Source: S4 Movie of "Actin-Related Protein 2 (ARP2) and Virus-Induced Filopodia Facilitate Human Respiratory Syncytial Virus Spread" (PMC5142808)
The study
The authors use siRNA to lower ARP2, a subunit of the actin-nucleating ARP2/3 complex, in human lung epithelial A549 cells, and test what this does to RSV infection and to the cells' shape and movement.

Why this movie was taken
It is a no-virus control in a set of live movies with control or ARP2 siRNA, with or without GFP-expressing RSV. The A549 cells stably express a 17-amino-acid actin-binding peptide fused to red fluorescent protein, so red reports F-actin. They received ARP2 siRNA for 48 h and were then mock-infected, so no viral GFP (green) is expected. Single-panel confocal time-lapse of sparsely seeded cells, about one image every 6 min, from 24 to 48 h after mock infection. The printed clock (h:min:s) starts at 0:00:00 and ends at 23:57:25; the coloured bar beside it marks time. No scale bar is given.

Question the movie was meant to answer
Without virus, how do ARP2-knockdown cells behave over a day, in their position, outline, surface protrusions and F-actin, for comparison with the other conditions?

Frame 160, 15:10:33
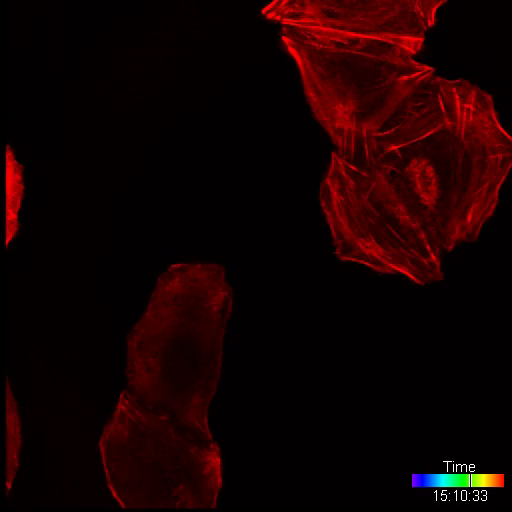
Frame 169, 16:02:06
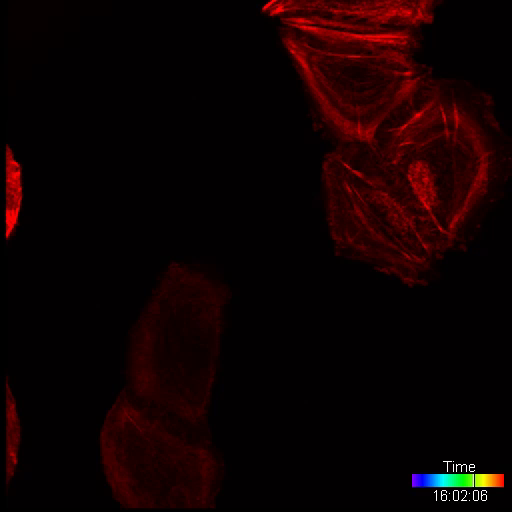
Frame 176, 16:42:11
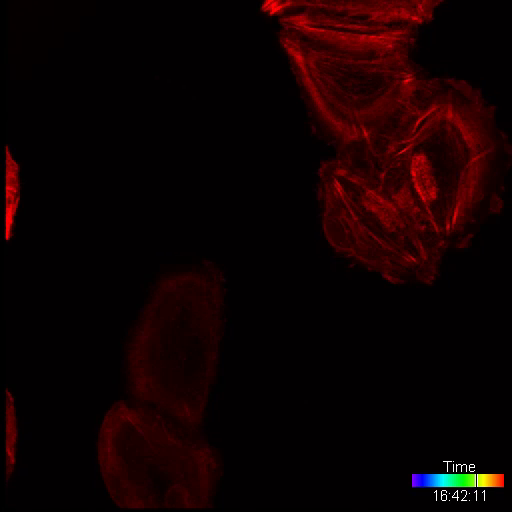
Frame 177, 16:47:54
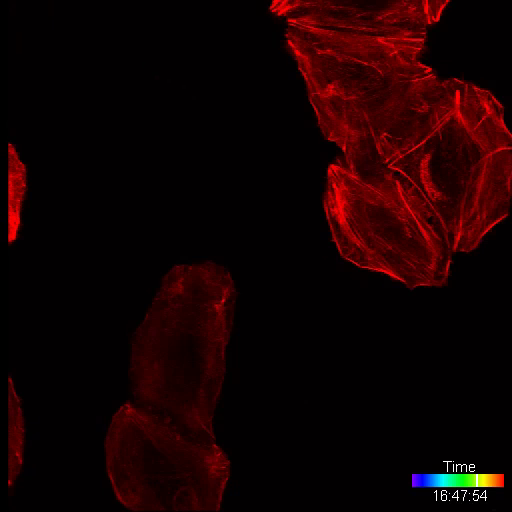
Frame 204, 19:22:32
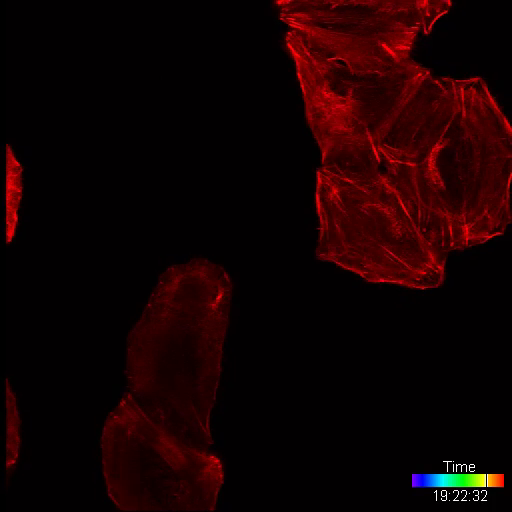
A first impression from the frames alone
The actin patch may be a mechanical anchor: a cable kinks at its edge. Seen: between about 14:19 and 16:25 a straight strand runs from the lower tip of the oval toward the cell's lower corner. Later, the straight cable from the junction with the left daughter bends into a V by about 18:42-19:05, with its vertex beside the crescent. By 19:22 a stub remains that ends near the crescent. Inference: a taut cable should kink only where something holds it, so the patch, or the nucleus beside it, may bear load. Notes 12 and the summary describe the kink and the patch separately and do not link them. Chance overlap in projection is possible.

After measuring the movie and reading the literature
Bent actin cable meets third cable, not patch
In one cell of one movie, a straight actin cable bends beside a bright actin patch, but a third cable meets it at the bend and lies close to the direction that would balance it, so the bend is no evidence that the patch bears load; no force was measured.

What cannot be tested comes first: whether the cable is taut, physically joined to anything, or at the same height as the patch needs a laser cut, a z-stack or adhesion and nuclear-link markers. The movie has one channel and no stated z-stack, and the event happened once.

The bend is real. One cable, nearly straight until frame 194, turns by 29 to 42 degrees over frames 195-198, without matching drift. A straight strand at the lower tip of the patch is also present before frame 177.

The anchor reading is not supported. The vertex has three limbs: a stub ending at a dark gap between cells, a cable to the upper right, and a cable running down. A bend between two taut limbs needs a third force. In 6 of 6 frames (195-200) the downward cable lies nearer the equal-tension balance direction than the patch does: 1-22 degrees off, against 47-76 for the patch. In 6 of 6 it also scores higher than a ray toward the patch. The patch is 10-13 pixels away while the bend forms. Two of two other three-limb nodes measured in this cell sit 42-57 pixels from the patch, so a patch is not required. By eye, kinked or branched cables without a patch also occur in 2 of 4 other movies. An earlier V, frames 177-184, had its apex at the cell contact, 28-30 pixels from the patch.

Several measurements go the other way. A second fit puts the downward cable 20-27 degrees off balance at 194-196 and 17-25 off at 201-203, where it also gives the patch a plausible tension ratio at 202-203. The gap toward the patch is brighter than the third cable at 198-199. Rays toward the patch are above median background in all six frames, though weakly. Control nodes balance only within 1-31 degrees. Patch and vertex both drift right. These keep the anchor alive at about 12%.

The early strand begins at the patch tip but, extended, usually runs along the left flank. The refocus at 177 puts strand and later kink in different planes, so they cannot be joined into one story.

The source paper uses this movie as a filopodia and motility control; text searched and Figs 7 and 9 opened show nothing on these structures. Nearest known is the connected, fusing stress-fibre network of PMC4714978. My inference: an ordinary stress-fibre branch node, about 75%, with only one further example added.

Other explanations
1. Patch or nucleus as anchor or obstacle (first reader): about 12%. For: proximity; strand starts at the patch tip; patch and dark nucleus-like area lie inside the opening of the V; weak patchward ray; shared rightward movement. Against: 10-13 px gap while the bend forms, poorer direction in 6 of 6 frames, 2 of 2 other nodes far from the patch. Out-of-plane link untested.
2. Chance overlap or focal effect: about 8% for the kink (it grows over 4 frames with no stage jump). More likely for the strand, which fades at 158-160, runs along the patch flank and is replaced by a cable clear of the patch after refocus at 177.
3. Adhesion or cell-cell junction at the vertex as sole cause: about 5%. The vertex moves, but the W limb ends at an intercellular gap. No adhesion marker, so untested.

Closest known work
Nearest: PMC4714978 (opened): in live U2OS cells dorsal fibres and transverse arcs connect at multiple points in a spider-net network, and arc fusion often starts at the connections. Same: cables meet at nodes and merge. Differs: cell type, no ARP2 siRNA, no node-angle measurement in the passages read. What is left as new: only one further example, in an ARP2-siRNA A549 cell.
PMC4352062 (opened) and PMC4728200 (opened): stress fibres or actin images treated as node-and-link networks in mechanical equilibrium; same principle, not this event.
PMC3344930 (opened): actin-cap fibres coupled to the nucleus through LINC, the established form of the first reader's nuclear idea; other cells.
PMC10576810 (opened): live LifeAct perinuclear actin patches with microvilli-like content in MET-active cancer cells, suggested to be coupled to the nuclear envelope. Same: persistent patch; differs: cells, cause, no cable kinking at a patch in the passages read.
PMC8043254 (abstract only): dorsal actin cables connect to the nuclear envelope through LINC.

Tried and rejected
Automatic kink tracker: jumped to the patch outline from 199; replaced by limb intersection and three-ray fit. The two replacement methods agree within about 11 deg on the third limb, but a check gives a worse balance at 194-196 and 201-203. Strand fit fails at 158-160. Drift rejected as cause of the kink; refocus at 177 precedes it by 18 frames. Patch-node co-movement was not tested against nuclear drift. Literature searches gave no paper directly on Y-shaped stress-fibre nodes in A549 cells.

